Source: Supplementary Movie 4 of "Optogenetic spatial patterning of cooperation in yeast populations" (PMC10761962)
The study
The authors put the yeast (Saccharomyces cerevisiae) invertase gene SUC2 under a blue-light-inducible promoter (EL222/pC120; OptoSuc2 strain). Invertase splits sucrose outside the cell into glucose and fructose, which neighbours can also use. Lit cells are meant to act as "cooperators", unlit cells as "cheaters".

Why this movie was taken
To vary the size of lit and dark domains while keeping total light constant. Cells are embedded in a thin agarose layer over a 1% sucrose gel in 6 cm dishes, in a 30-min-step flatbed-scanner time-lapse (step inferred from clock and frame count). A projector casts parallel blue lines, always 25% lit and 75% dark, with different repeat distances (wavelengths). Grey level reports cell density (brighter is denser); the first image was subtracted as background. Layout: 15 dishes, apparently five wavelengths in columns, finest at left, and three replicates in rows (inferred). The light itself is not shown. Clock in h:min, 00:30 to 50:00; scale bar 2 cm.

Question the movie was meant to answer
How does cell density change over time in the lit and dark domains, and does this depend on the stripe wavelength?

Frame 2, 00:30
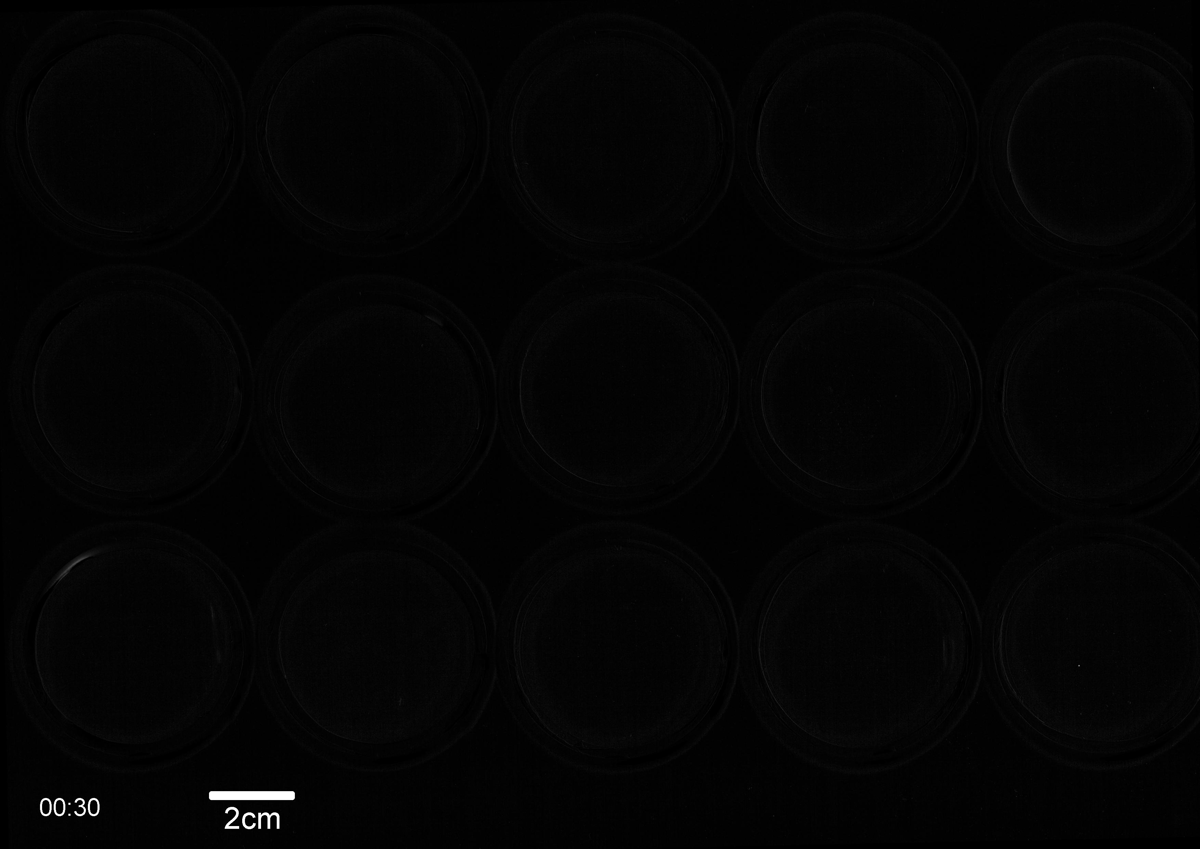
Each dish holds yeast fixed in a thin agarose layer over sucrose, so the cells and their daughters stay put while small sugars diffuse between them. In blue light, EL222 pairs up, binds the pC120 promoter and switches on SUC2. The cells secrete the invertase, and from other work most of it is held in the space between membrane and wall. There it splits sucrose into glucose and fructose, of which the producer captures only a small share through its hexose transporters; the rest leaks to neighbours. Lit cells therefore pay for the enzyme, and dark cells can grow on what escapes.

With the lit fraction fixed at a quarter, changing the repeat distance changes how far sugar must travel to reach the middle of a dark band, and how much of it the lit cells keep. Sugar probably diffuses millimetres within hours, so fine stripes may blur together while coarse ones leave dark interiors starved.

At 00:30 the populations have not grown measurably: even strongly brightened, the gels show no stripes and no consistent difference among wavelengths. Because the first image was subtracted, the seeded cells are present but cancelled out. Promoter activation and enzyme secretion may have begun, but density cannot report them yet; the bright arcs at the rims are not growth.

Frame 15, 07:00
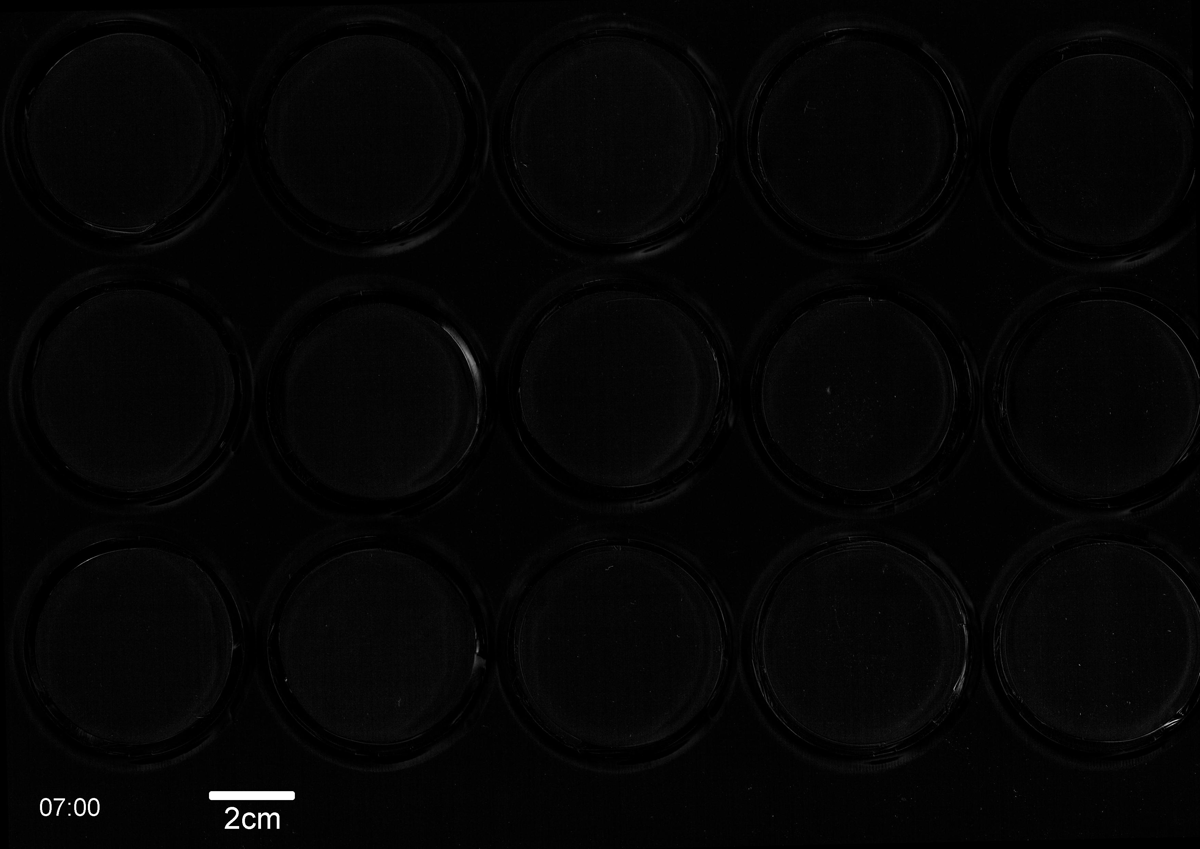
The lit cooperators in the coarsest dishes are just beginning to outgrow their dark neighbours, at the edge of what density can resolve. At the widest stripe spacing, broad bands creep above scan noise from about 05:00 to 06:00 and are present in all three replicates by 07:00; weaker ones appear at the second-coarsest spacing. The two finest wavelengths show no stripes. Much of the slight, even haze is scan drift, since the empty space between dishes brightens too, but dark cells in the broad gaps gain almost nothing beyond it. That argues against much early growth on carried-over sugar or leaky SUC2 expression.

The delay probably does not lie in the light switch. In other work EL222 activates within seconds to minutes, and SUC2 transcription and secretion should follow within an hour or two. More likely, sparse lit cells make little hexose at first, and most of it diffuses into the gel, so each producer sees a low concentration and divides slowly. A related light-controlled SUC2 strain also lagged, which its authors attribute to the time needed to accumulate invertase and split sucrose (PMC8386412). Several doublings could also pass unseen, because scattering follows cell number and the starting population is thin.

The wide bands may lead because a broad block of producers keeps more of its hexose among its own cells.

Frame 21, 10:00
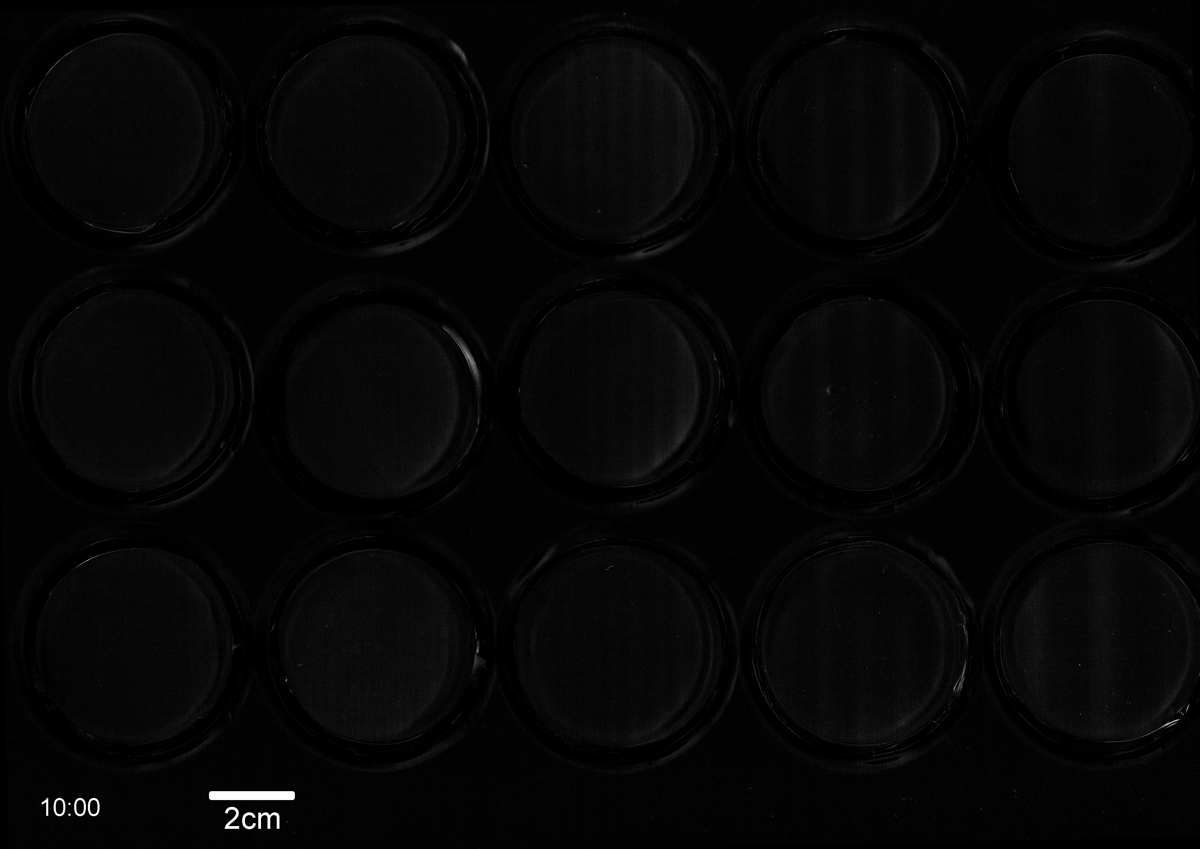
The light-driven cooperators have now clearly outgrown their neighbours in the three coarser wavelengths. The bands already hinted at in the two coarsest strengthen steadily, and those of the middle wavelength emerge between about 07:30 and 09:00. The denser bands are presumably the lit quarter, since they are narrow and their spacing widens with wavelength.

Lit cells probably gain first because hexose is most concentrated where invertase is made, and each division adds another producer to the band. This local feedback could outweigh the cost of the enzyme. Dark cells are not clearly excluded: density also rises between the closely spaced bands of the middle wavelength, strongly in one replicate, consistent with shared sugar, while broad dark domains stay dim at the coarsest.

The two finest wavelengths show no clear stripes, yet their cells are growing: averaged over the dish, they gain about as much as the coarsest populations. Diffusion is probably spreading their sugar evenly and thinly, though blurred light or limited scanner resolution could also hide fine bands. One-sided brightening at some gel margins ignores the stripes, so I would not read it as cooperation.

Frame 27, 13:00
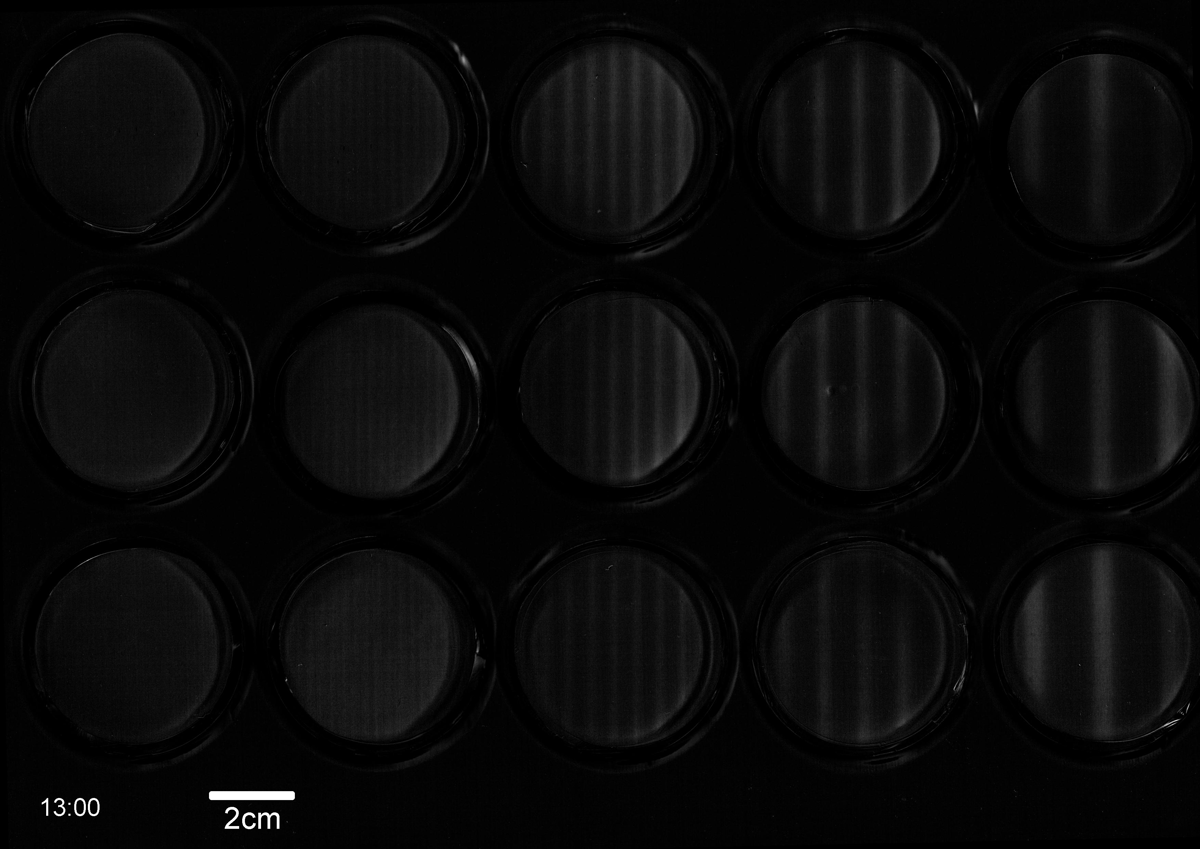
The lit cells are now multiplying fast enough that their bands stand out without brightening in the three coarser wavelengths, probably because each band's growing stock of producers speeds local sucrose splitting. The second-finest dishes have developed fine, regular stripes from about 11:00, so diffusion had not erased their pattern. The finest dishes show no stripes and look dim beside the bright bands, but they are not lagging as populations: averaged over the dish they match the lower coarsest replicates, and they are as dense as or denser than most broad dark gaps. Since 10:00 they have grown about threefold, against about fourfold for the coarsest lit bands. Their growth is spread thinly rather than absent.

Stripes only about 2.6 mm apart are informative: free hexose should cross the dark gap in about an hour, yet lit cells still lead. They probably capture some sugar at their own walls before it escapes.

Dark cells share unevenly. Density rises between bands at the middle wavelength, while the broad dark domains stay dim at the coarsest apart from soft band flanks, which suggest leaked sugar feeding the nearest neighbours, though spread light could contribute. Replicates still differ in strength.

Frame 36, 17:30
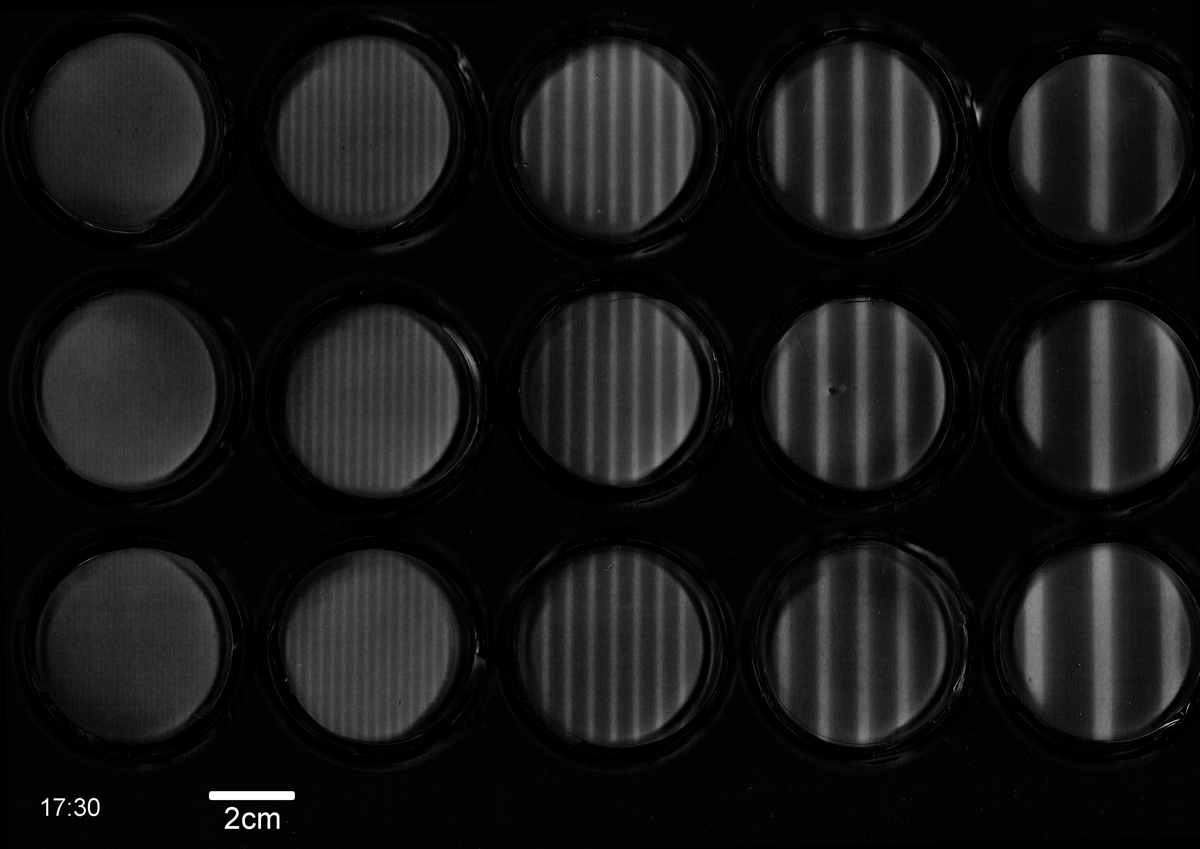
The yeast are now in rapid growth at every wavelength, and distance from producers increasingly decides which dark cells take part. Between 13:00 and 17:30 the lit bands brighten strongly, about threefold at the coarsest wavelengths, although the coarsest bands have just passed their fastest growth, near 15:30 to 16:00. Something is beginning to limit the most crowded cooperators. At the two coarsest wavelengths, density falls off gradually from each band and the dark interiors stay dim. Free hexose could diffuse about 4 mm in this time, so the crowded cells near each band probably consume much of it on the way.

At the second-finest wavelength, dark cells rise almost with their lit neighbours, leaving fine stripes on a dense background. The finest dishes brighten almost evenly, and as whole populations keep level with the coarsest ones. From about 15:00 they also carry very faint stripes 1.3 mm apart, only about 3% above and below the mean. Thin producer stripes probably lose most of their hexose to neighbours, which shrinks their own lead but feeds everyone. Projector blur inducing all cells weakly could add to this evenness. Replicates have become more alike, suggesting their differences were partly in timing.

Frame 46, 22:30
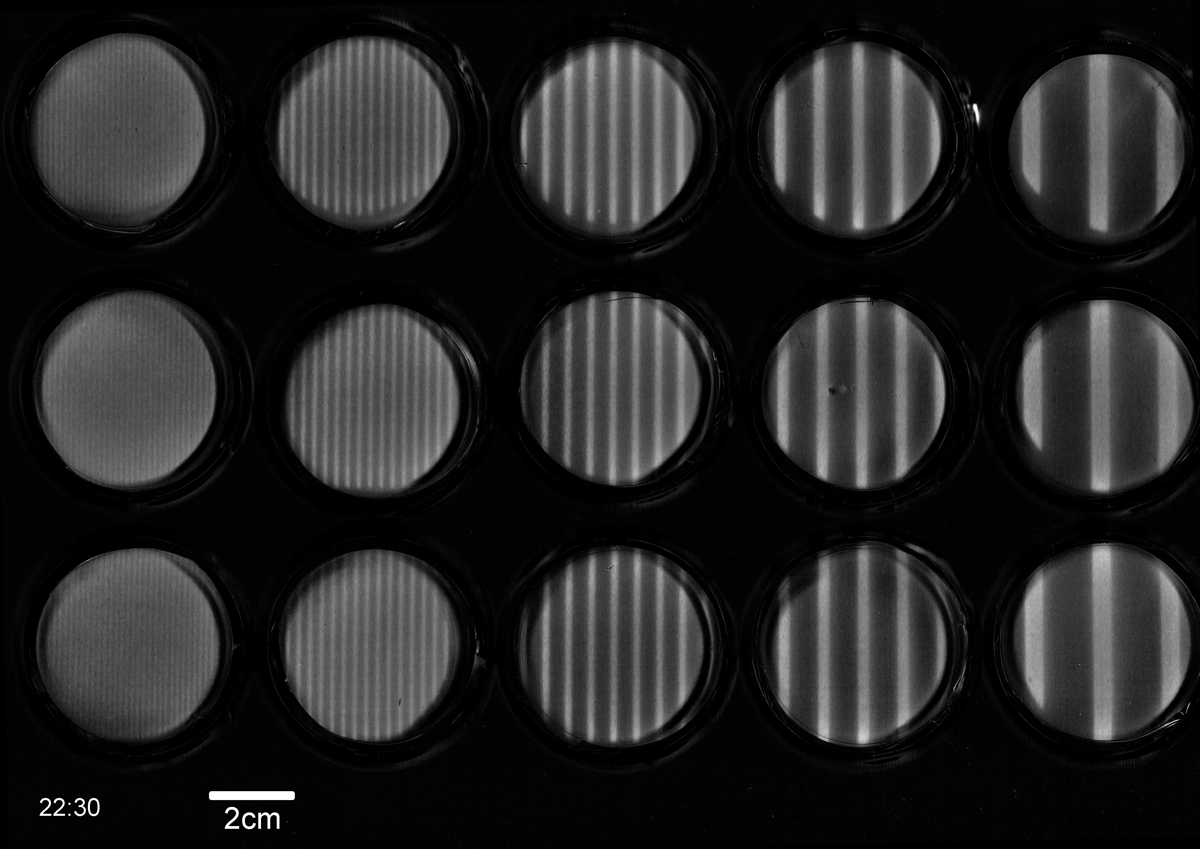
Growth in the coarsest dishes is passing from the cooperators to the remote dark cells. Between 17:30 and 22:30 the coarsest lit bands still gain about a quarter to two-fifths, but almost stop by the end. As they slow, dark cells deep in the gaps speed up, roughly doubling both their hourly gain and their density. The flanks tend to accelerate first and the interiors an hour or two later. The gaps turn from near-black to a nearly even grey, leaving relatively sharper band edges.

This order suggests that hexose is moving outward: bands that no longer divide still hold invertase and consume less of what it makes, so more probably escapes. A constant leak of SUC2 would not by itself predict a late rise timed to the bands' arrest. The bands may lack oxygen or another nutrient; in related yeast, producers drain a second nutrient from cells around them (PMC8386412). Scattering could also flatten at high density.

The finest dishes nearly double and overtake the coarsest in average density, because few of their cells are far from a producer. Their stripes become plain, though only 5 to 7% above and below the mean: even 1.3 mm apart, producers keep a small lead while sharing most of their sugar.

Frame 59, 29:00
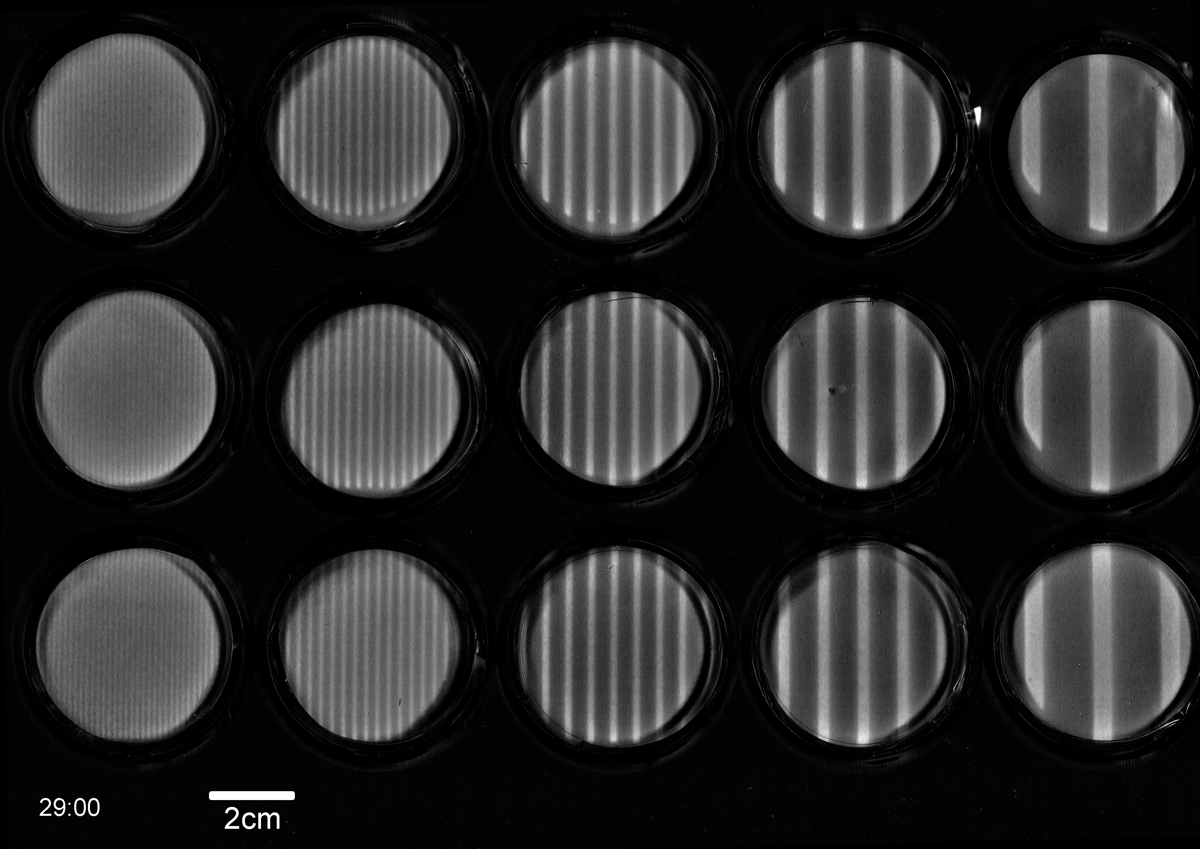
The last substantial growth is by dark cells far from any producer, and then nearly every population stops. Between 22:30 and 29:00 the lit bands of the three coarser wavelengths gain only a few per cent, and the finest dishes gain roughly a tenth. The deep interiors of the coarsest gaps rise by about a quarter to a half, mostly before 26:00, then level off. Because their neighbouring bands are static, this is not glow spilling from lit cells. It fits sugar still reaching remote dark cells, since crossing the roughly 6 mm to the middle of a coarse gap takes about 8 to 10 hours, although slow use of shared ethanol could contribute.

Scattering saturation alone cannot explain the general arrest, because dark cells stall at much lower density than lit ones. A shared shortage is more likely: sucrose, another nutrient or oxygen. Dark cells may stop sparse because nearby bands have already drawn nutrients from the gap.

The bands persist because embedded cells cannot mix, so they largely record who captured resources earlier. Even the finest stripes remain faintly visible: sharing has nearly, but not fully, erased the producers' lead.

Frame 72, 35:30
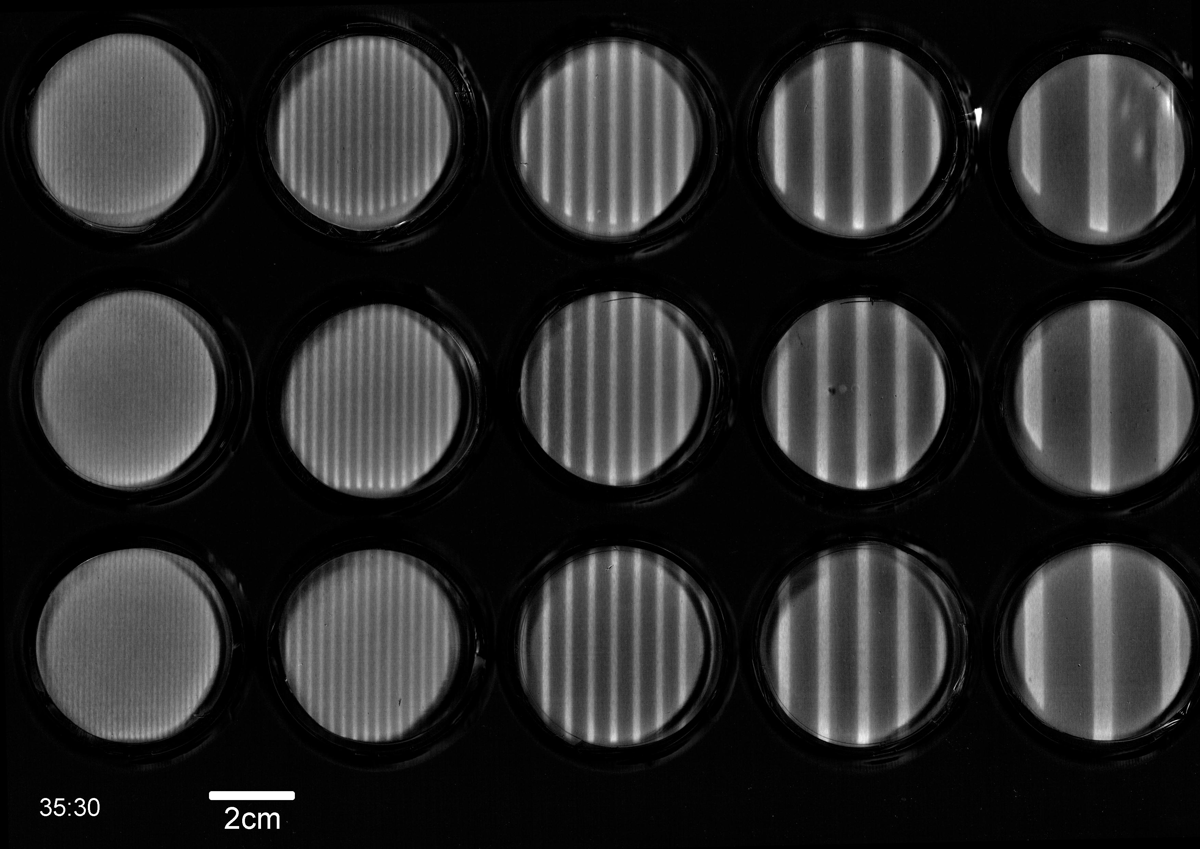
The yeast have essentially stopped adding density at every wavelength: between 29:00 and 35:30 neither lit bands nor dark domains change beyond scan-to-scan drift. The soft patches spreading through one coarsest dish ignore the stripes and have no counterpart in its replicates, so they are more likely moisture or gel lifting than growth.

The plateau narrows the explanations. Sucrose left under the wide dark domains should keep diffusing toward the invertase-rich bands and feed their edges first, yet those edges do not thicken. Either sucrose is nearly spent throughout, or another shared need such as nitrogen or oxygen now holds growth back. The flow that fed the remote dark cells has ended or no longer helps them, since their domains no longer rise.

No further, ethanol-fuelled rise appears either, so any respiration probably supports maintenance more than division. Light may still drive SUC2, but enzyme without usable substrate cannot change the pattern, and density cannot distinguish resting cells from dead ones.

